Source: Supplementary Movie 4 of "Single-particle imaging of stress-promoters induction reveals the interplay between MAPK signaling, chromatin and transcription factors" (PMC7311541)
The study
The authors use a live mRNA reporter to follow transcription from stress-responsive promoters in single budding yeast (Saccharomyces cerevisiae) cells under hyper-osmotic stress, and test how the MAPK Hog1, chromatin and transcription factors relate to it.

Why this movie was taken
It is the step protocol of a flow-channel series (step, pulse, ramp). NaCl is raised to 0.2 M at time zero and held constant. Cells carry pSTL1-PP7sl (STL1 promoter driving 24 PP7 RNA stem-loops at the GLT1 locus), PP7-GFP, Hog1-mCherry and Hta2-tdiRFP. Four panels, left to right: green, PP7-GFP, maximum projection of a Z-stack, where a bright nuclear focus marks a transcription site; red, Hog1-mCherry, for its nuclear localisation; a third channel, probably far-red Hta2-tdiRFP (histone, nuclear marker); a merge, apparently of green and red. Fluorescein in the salt-free medium gives the green background: brighter background means less NaCl. The printed clock runs from +00 to +34, taken as minutes. No scale is given.

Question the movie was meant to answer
During a constant salt step, do Hog1 localisation and PP7 signal change in individual cells, when, and for how long?

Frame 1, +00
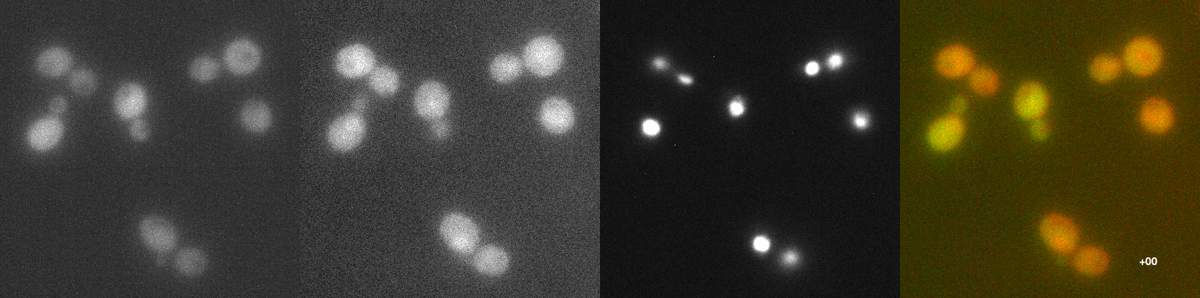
These budding yeast cells are still in a basal state, with the osmostress pathway apparently not yet engaged. In yeast generally, a rise in external salt draws water out of the cell, and the Sln1 and Sho1 sensor branches activate the MAPKK Pbs2, which phosphorylates Hog1. Active Hog1 accumulates in the nucleus and, with transcription factors such as Hot1 and Sko1, recruits chromatin remodellers and polymerase to promoters like STL1, which normally drives a glycerol importer. As glycerol builds up and volume recovers, Hog1 leaves the nucleus. Here the STL1 promoter drives RNA stem-loops that bind PP7-GFP, so several nascent transcripts at the locus should gather the coat protein into a nuclear focus. The constant 0.2 M step asks how long each cell keeps Hog1 nuclear and the promoter firing.

At +00, Hog1-mCherry is spread through each cell, with no enrichment where the histone signal places the nuclei. PP7-GFP is also diffuse, without a clear focus, so STL1 transcription is undetectable. Two cells carry more PP7-GFP than the others, probably expression differences rather than promoter activity. Several cells bear buds, and the small buds lack a distinct nucleus, so the population is growing and not synchronised. One frame cannot show whether salt has already reached them.

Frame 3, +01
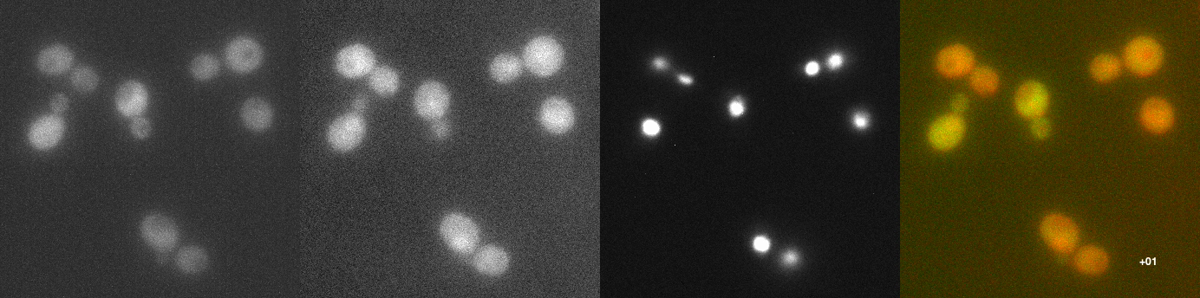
The cells still behave as unstressed: the STL1 promoter has not visibly responded by +01, and PP7-GFP forms no nuclear focus. Hog1 cannot be judged afresh here, because its picture and the histone picture repeat those of +00; both were evidently taken less often than PP7-GFP. The cells have not shrunk either, although water loss should be almost immediate once salt arrives. The fluorescein background, which marks salt-free medium, is unchanged, so the likeliest reading is that the 0.2 M NaCl has yet to reach these cells. A slow cellular response is a weaker explanation, because in other yeast work cell volume drops at once on osmotic shock [PMC3835318].

In one of the cells rich in PP7-GFP, the signal is uneven, with a dimmer region to one side. That is probably a vacuole excluding the protein, since a transcription site would appear as a compact nuclear spot.

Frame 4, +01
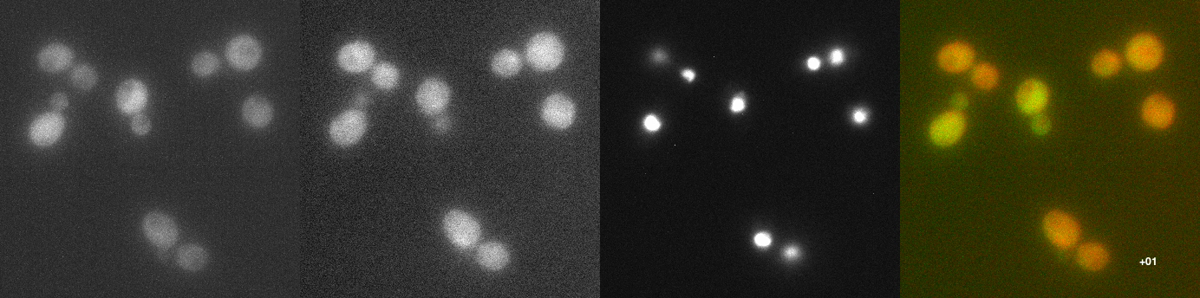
The salt is probably just arriving, and the cells are already losing water. Six cells whose outlines can be measured lose about 5 to 8% of their projected area between the last picture and this one, as expected when raised external salt draws water out. The refocusing seen at the same moment could account for part of it. The fluorescein background has fallen only slightly, by about 4%. A stack projected at its brightest plane would hide a fall that came partway through it. The stronger dimming in the merge comes from the Hog1-mCherry background and does not report salt.

Inside the cells, this fresh Hog1-mCherry picture still shows the kinase spread through cytoplasm and nucleus, so water loss begins before visible import. A faint brighter patch near the nucleus of the cell with high PP7-GFP is no stronger than the grain. The STL1 promoter shows no PP7-GFP focus, as expected if Hog1 phosphorylation and import have not yet had time to act.

In one mother–bud pair, the histone signal of the smaller cell goes from elongated to rounder. That may be nuclear rotation or the end of mitosis, but defocus could also explain it.

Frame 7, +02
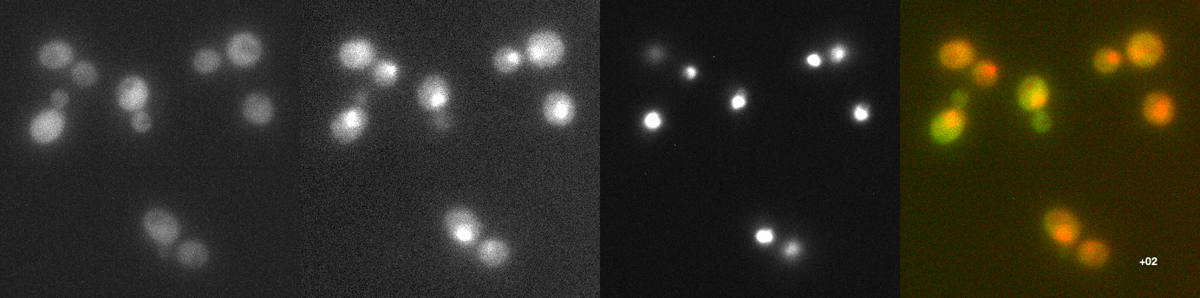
Hog1 has now switched on: since its last picture, less than a minute ago, it has moved from a spread-out distribution into the nucleus in most cells. Hog1-mCherry forms patches that coincide with the histone-marked nuclei while the surrounding cytoplasm dims. This is relocalisation of existing kinase, since new synthesis would be too slow. In yeast generally, Pbs2 phosphorylates Hog1 and the active kinase is then imported and retained.

The fluorescein background fell steeply later in +01, to about two thirds of its starting level, so salt has clearly arrived. Hog1 was not imaged between that fall and now. The lag for sensing, phosphorylation and import is therefore under a minute, but its exact length is unresolved. The cells have also stayed shrunken, with projected areas about 6 to 10% below the start where they can be measured, so water loss accompanies or precedes import.

The near-synchronous response fits a shared step input. Enrichment is weaker in the large cell and the daughter whose histone signals are faint, so defocus may explain their difference. Small buds without a nucleus show no Hog1 patch.

PP7-GFP still forms no convincing focus, so Hog1 import precedes detectable STL1 transcription, probably because factor recruitment, chromatin opening and accumulation of nascent RNA take longer.

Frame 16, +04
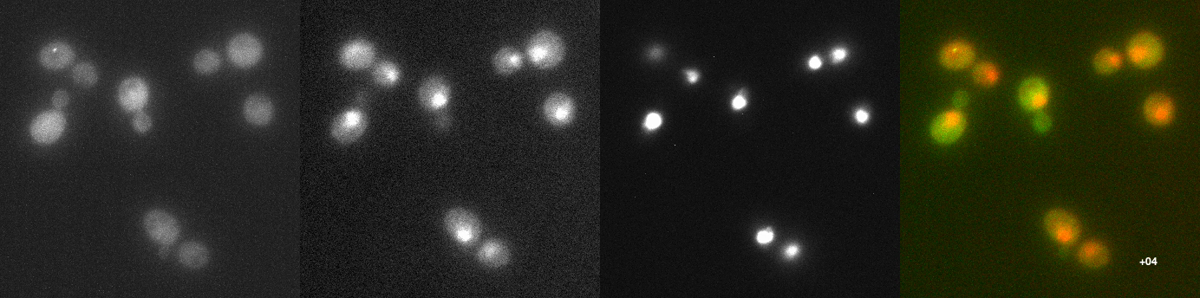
The STL1 promoter has now fired in one cell. A compact PP7-GFP focus forms at about +03 in the large cell with the faint histone signal, and it is still there at +04. It lies over that nucleus and stays in place, as expected for several nascent stem-loop RNAs held at one locus and binding coat protein, rather than a drifting single mRNA.

The focus follows visible Hog1 import by roughly one to two minutes. This time probably goes into factor binding, nucleosome removal, polymerase loading and synthesis of the loops. Hog1 enrichment is hard to see in this cell, probably because its nucleus is out of focus, whereas the projected PP7 signal still captures the site.

Hog1-mCherry remains nuclear in most other cells, yet they show no clear focus. Kinase import is therefore shared across the population, while promoter firing varies in timing, probably because chromatin opening is stochastic. The lower daughter's nucleus has sharpened and its Hog1 patch is clearer, favouring defocus as the earlier explanation there.

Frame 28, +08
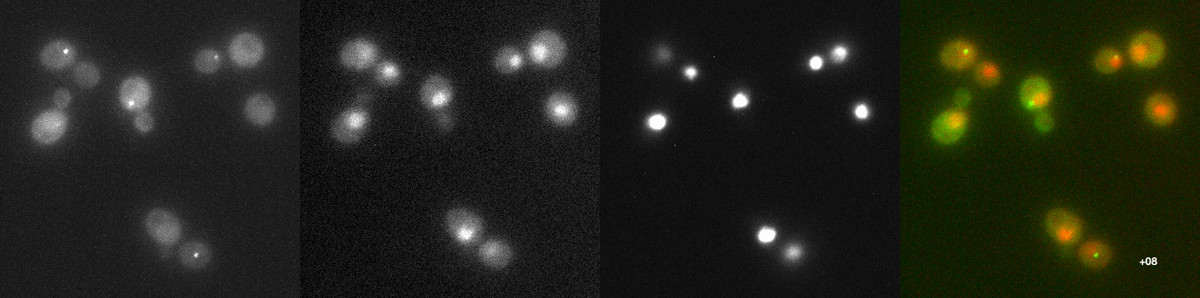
The STL1 promoter is now firing in more cells, with start times spread over minutes despite the near-synchronous Hog1 import. PP7-GFP foci appear at about +06 in both the smaller cell of the upper-right pair and the PP7-rich central mother, and from about +07 in the lower daughter, whose focus is bright at +08. A faint point in the left PP7-rich cell at +07 to +08 may be another start. The first focus persists, fluctuating in brightness. Its position shifts within the cell along with the histone signal, which supports a chromosomal site. In the central mother the focus lies at the edge of the nucleus, so the locus may be peripheral there.

Several cells with clear nuclear Hog1 still lack a convincing focus, including the single cell on the right and the lower mother. Nuclear Hog1 is therefore not enough to set firing time; slow, variable factor binding and nucleosome removal probably are. Once started, a site stays active for minutes, suggesting repeated polymerase loading.

Hog1 remains nuclear in most cells, without clear export. Its weaker patch in the lower daughter accompanies a blurring nucleus, so defocus is likely.

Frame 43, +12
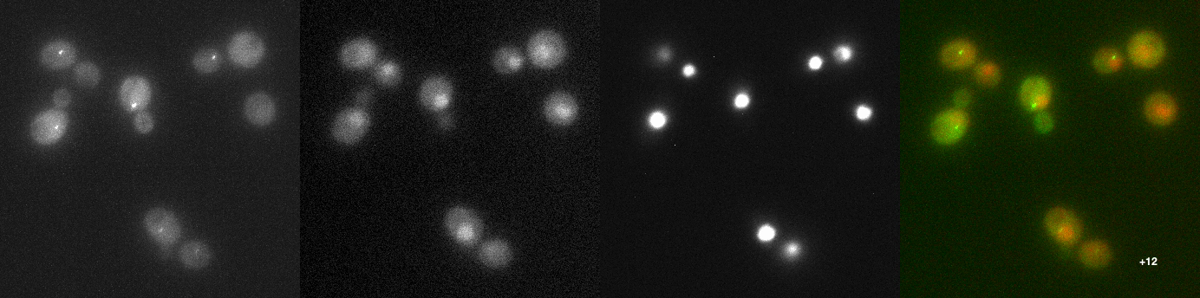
Adaptation is probably beginning: Hog1 is leaving the nucleus while salt presumably stays high. Between +08 and +12, Hog1-mCherry's nuclear patches gradually lose contrast with the cytoplasm, most clearly in the left PP7-rich cell and the single cell on the right. Their histone signals stay sharp, so defocus is unlikely there, and bleaching alone would not even out the two compartments. In yeast generally, glycerol build-up and phosphatases lower Hog1 activity. The cells are also regaining size: those that can be measured are on average back to within about 4% of their starting area, which fits water returning as osmolyte accumulates. Export is incomplete and uneven, since the central mother keeps a distinct patch.

STL1 output is turning over cell by cell. The left PP7-rich cell gains a clear focus late in +08, and the lower mother gains a weak one at about +09, showing late starts. The lower daughter's focus, bright until about +11, fades and is nearly gone by +12, probably because initiation stops and the remaining transcripts are released. Three earlier sites persist, with the first flickering but still present. The single right-hand cell still shows no convincing focus, despite its earlier strong Hog1 import.

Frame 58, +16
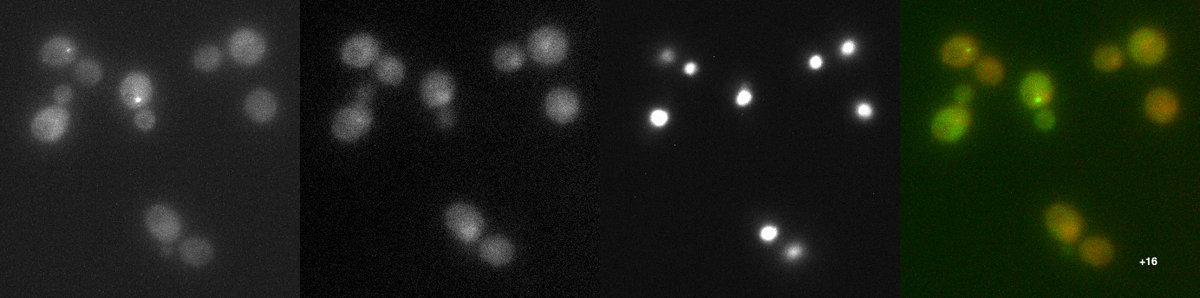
Three of the five active STL1 promoters shut down over this interval while Hog1 finishes leaving the nucleus, consistent with adaptation. The fluorescein background stays low, so salt has apparently not been withdrawn, and measurable cells have regained roughly their starting size. By +16, Hog1-mCherry is nearly even in most cells, though the histone signals remain bright. The central mother keeps only a weak patch.

PP7-GFP foci disappear one by one: in the lower mother after +13, in the smaller upper-right cell during +14 to +15, and in the left PP7-rich cell around +15, after dimming first. Fading fits blocked initiation, with the last polymerases finishing and releasing their RNAs. The left cell's Hog1 patch weakened well before its focus vanished, so shutdown probably trails export by minutes.

A new, weak PP7-GFP spot appears in the large upper-right cell from about +15. It comes and goes between frames and moves over or beside the histone-marked nucleus, so it is probably a faint late site, though a single transcript cannot be excluded. If it is a site, this promoter opened only as nuclear Hog1 was nearly gone.

The first cell to fire is still active after about 13 minutes, with a dip at +16; the left cell managed about seven. The central mother's focus stays bright. Its Hog1 also lingered longest, suggestive but only one cell. The single right-hand cell still shows no focus, so it probably missed its window.

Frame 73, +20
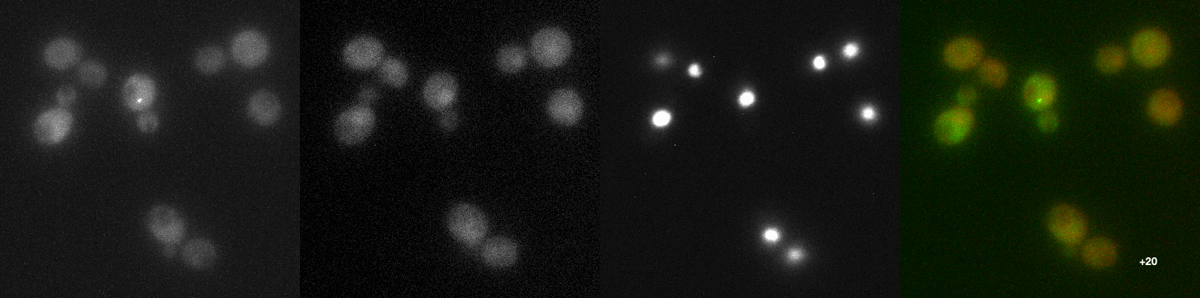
Adaptation is nearly complete: Hog1 has stayed out of the nucleus, and only one STL1 promoter remains clearly active. The salt was not perfectly steady, however. At about +18 the fluorescein background rises for under a minute, roughly halfway back to its salt-free level at the peak, so the channel probably delivered a brief dilution. It then settles about a quarter lower than before, which could mean slightly more salt. The adapted cells do not visibly swell or shrink in response, and Hog1-mCherry remains almost even, so the disturbance was too short or too small to restart the pathway. The low Hog1 signal before it suggests the cells had already reset themselves, probably through glycerol accumulation and phosphatases.

The first cell to fire dims sharply from +18, and its PP7-GFP focus flickers out at about +19, after some 16 minutes. The fade fits initiation stopping while engaged polymerases finish, but it coincides with the brief dilution, which may have hastened it. The weak spot in the large upper-right cell flickers on until about +18 and is then gone.

The central mother still holds a bright focus at +20, about 15 minutes after its start, although its Hog1 patch is barely detectable. STL1 output can therefore outlast visible Hog1 enrichment. Polymerases still crossing the long GLT1 gene could explain a few minutes of delay, but the sustained brightness makes continued initiation likely, perhaps from residual active Hog1 or a still-open promoter. No silent cell restarts.

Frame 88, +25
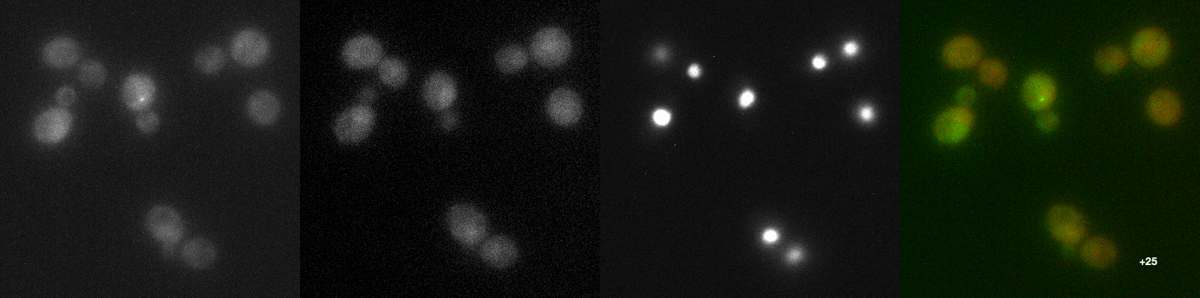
The system sits in an adapted state, with one STL1 promoter still running on after visible Hog1 enrichment has gone. Hog1-mCherry stays almost even between nucleus and cytoplasm in nearly all cells, and the fluorescein background is low and steady, so the pathway has stayed off under apparently constant salt.

The central mother keeps its PP7-GFP focus throughout, fluctuating but fairly bright until about +24, then weaker at +25, some 19 minutes after it began. The dimming may be the start of shutdown, though one weak frame cannot exclude a pause between bursts.

GLT1 is roughly 6 kb, and at typical yeast elongation rates a polymerase should cross it in about five minutes. A focus lasting some nine minutes beyond near-complete Hog1 export therefore strengthens the case for continued initiation, probably from low residual Hog1 activity or a stably open promoter. Slow release of finished transcripts is another possibility. No silent cell fires, including the single right-hand cell.

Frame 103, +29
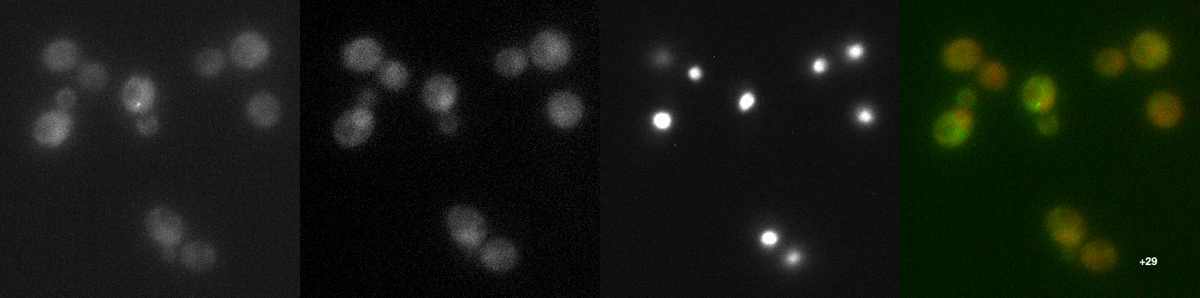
The system stays adapted, and the central mother's STL1 promoter has weakened but not shut down. Her PP7-GFP focus flickers and persists to +29, about 24 minutes after it appeared. It is roughly a third dimmer than at +20, more than her overall PP7-GFP has faded. The dimming at +25 was therefore part of a slow decline, probably with fewer polymerases loaded on the gene. The focus shifts slightly but stays at the edge of the histone-marked nucleus, consistent with chromatin movement at one locus.

Hog1-mCherry remains nearly even in most cells, but a faint patch now lies over this mother's nucleus and a similar one over the left PP7-rich cell's nucleus. It could be residual or basal nuclear kinase, or simply the vacuole and bleaching changing the contrast. The left cell's promoter is silent, so such a patch alone does not explain why the mother's stays open. The fluorescein background stays low and no silent site restarts, so sustained salt alone does not re-trigger the pathway.

The central mother's bud still lacks a histone-marked nucleus. Hog1 is known to delay the cell cycle, but half an hour without division could also be normal.

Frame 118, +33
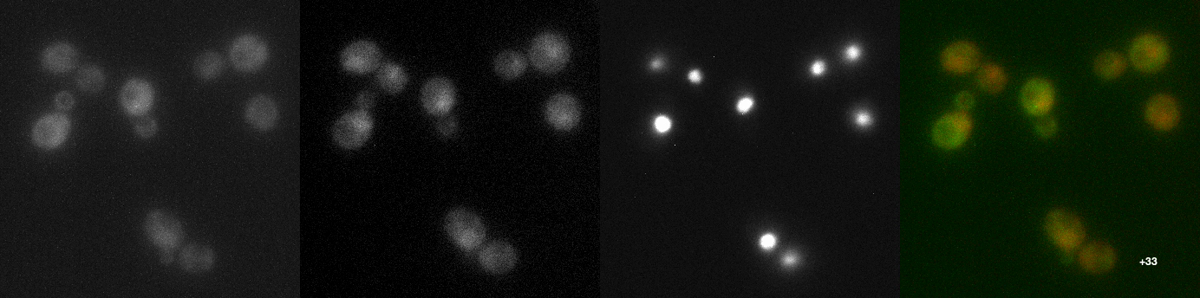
The last active STL1 promoter is fading towards silence. The central mother's PP7-GFP focus dims through +30, is still distinct at moments in +31, and drops in and out near the limit of detection at +32 and +33. The remaining point keeps the same place at the edge of her nucleus, so it is probably the same site with very few nascent RNAs rather than noise. That gives this site about 25 to 27 minutes of activity. Her histone-marked nucleus stays sharp, so defocus is an unlikely cause of the fading. Initiation probably became rare, with the last polymerases on GLT1 finishing and releasing their RNAs, although a long pause between bursts cannot be excluded.

Hog1-mCherry stays nearly even in most cells and the fluorescein background low, so this shutdown happens without salt withdrawal at the time. Residual kinase activity or an open promoter may have delayed closure in this cell but did not make it permanent.

In the first cell to fire, the blurred nucleus comes into better focus, supporting defocus as the reason its early Hog1 import was hard to see. It now shows no clear Hog1 patch, consistent with adaptation there too.

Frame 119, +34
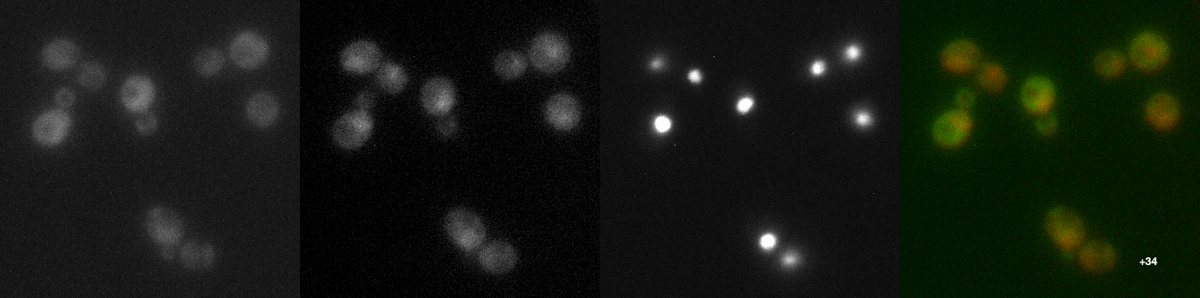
The cells remain adapted at the end of the movie, with no STL1 site distinct in any of them as far as PP7-GFP can show. The central mother has no focus above the grain at +34. One blank frame after such an intermittent signal cannot prove her promoter is closed, so her shutdown time is uncertain by a few minutes.

Hog1-mCherry is still nearly even across most histone-marked nuclei, and the fluorescein background stays low, so the cells apparently adapted without salt being withdrawn, apart from the brief dip at about +18. Cells that can be measured are about 5 to 10% larger in projected area than at +00, consistent with recovered volume and probably renewed growth.

Over the whole step, Hog1 entered the nuclei almost together at about +02 and had mostly left by +16. Clear STL1 sites started between +03 and +09 and lasted from about five to more than twenty-five minutes. The large upper-right cell showed only a weak, late spot, and two cells, the single right-hand one and the upper-left daughter, never visibly fired. The shared kinase pulse thus opens a window, and local promoter events probably decide each cell's use of it.

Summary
High external salt draws water from yeast, and the osmosensing pathway activates Hog1, which enters the nucleus and helps switch on STL1. As glycerol accumulates, the pathway normally resets. Here the fluorescein background falls during +01, and measurable cells lose about 6 to 10% of their projected area as salt arrives. Hog1-mCherry moves into most nuclei together by +02, loses enrichment from about +08 to +12, and is nearly even by +16, while cell size returns to its starting value by about +13 to +17. The first PP7-GFP focus appears at about +03, and five more clear sites start by +09. A seventh cell, the large upper-right one, shows a weak intermittent spot at about +15 to +18. Sites last from about five to more than twenty-five minutes, and all but the central mother's are silent by about +19. Hers dims slowly and stays detectable at times to +33. The background stays low except for a rise of under a minute at about +18, probably a brief dilution, so the cells apparently adapt under nearly constant salt. Glycerol, Hog1 phosphorylation and chromatin were not imaged; their roles come from other work.

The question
Yes, both signals change in individual cells, and the movie answers this clearly for most of them. Hog1 is diffuse at +00, nuclear at +02, fading at +12 and nearly even at +16 and after, so enrichment lasts roughly 10 to 14 minutes. PP7-GFP foci are absent at +00 and +02, present in several cells at +12, left in one at +25, and not distinct at +34. In the same study's pulse movie, cells swell back at once when salt is removed at about +06, Hog1 has left most nuclei by about +08, and foci are gone by about +10. The longer response here therefore fits continued salt and slower self-adaptation. Durations are only partly resolved: Hog1 was sampled about once every 50 seconds, and flicker, bleaching, defocused nuclei and weak foci blur the endpoints. Two of nine nucleated cells, the single right-hand cell and the upper-left daughter, show no focus. The movie shows order, not cause.

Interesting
First, the central mother's STL1 site outlasts visible Hog1 enrichment by about fifteen minutes and often lies at the nuclear edge. A stably open promoter, residual Hog1 activity or slow transcript release could explain this. A faint late Hog1 patch lies over her nucleus, but the left PP7-rich cell has a similar one with a silent promoter, so residual nuclear Hog1 alone is not enough. The persistence is fairly certain, its cause and the peripheral position much less so. Acutely inhibiting Hog1 after export, with a nuclear-pore marker present, would test it.

Second, the single right-hand cell imports Hog1 strongly but shows no focus. Its promoter may have stayed closed, though its low PP7-GFP could hide a weak site. I am moderately sure it was silent. Single-molecule RNA FISH, or a second STL1 reporter in the same cell, would distinguish these.

Third, the first cell to fire loses its focus just as the fluorescein background briefly rises at about +18. Hog1 was already out, so its promoter may have been closing anyway, or the dilution may have hastened it. Confidence in a link is low, since the central mother's site did not respond. Giving adapted cells deliberate half-minute dilutions while sites are active would test it.

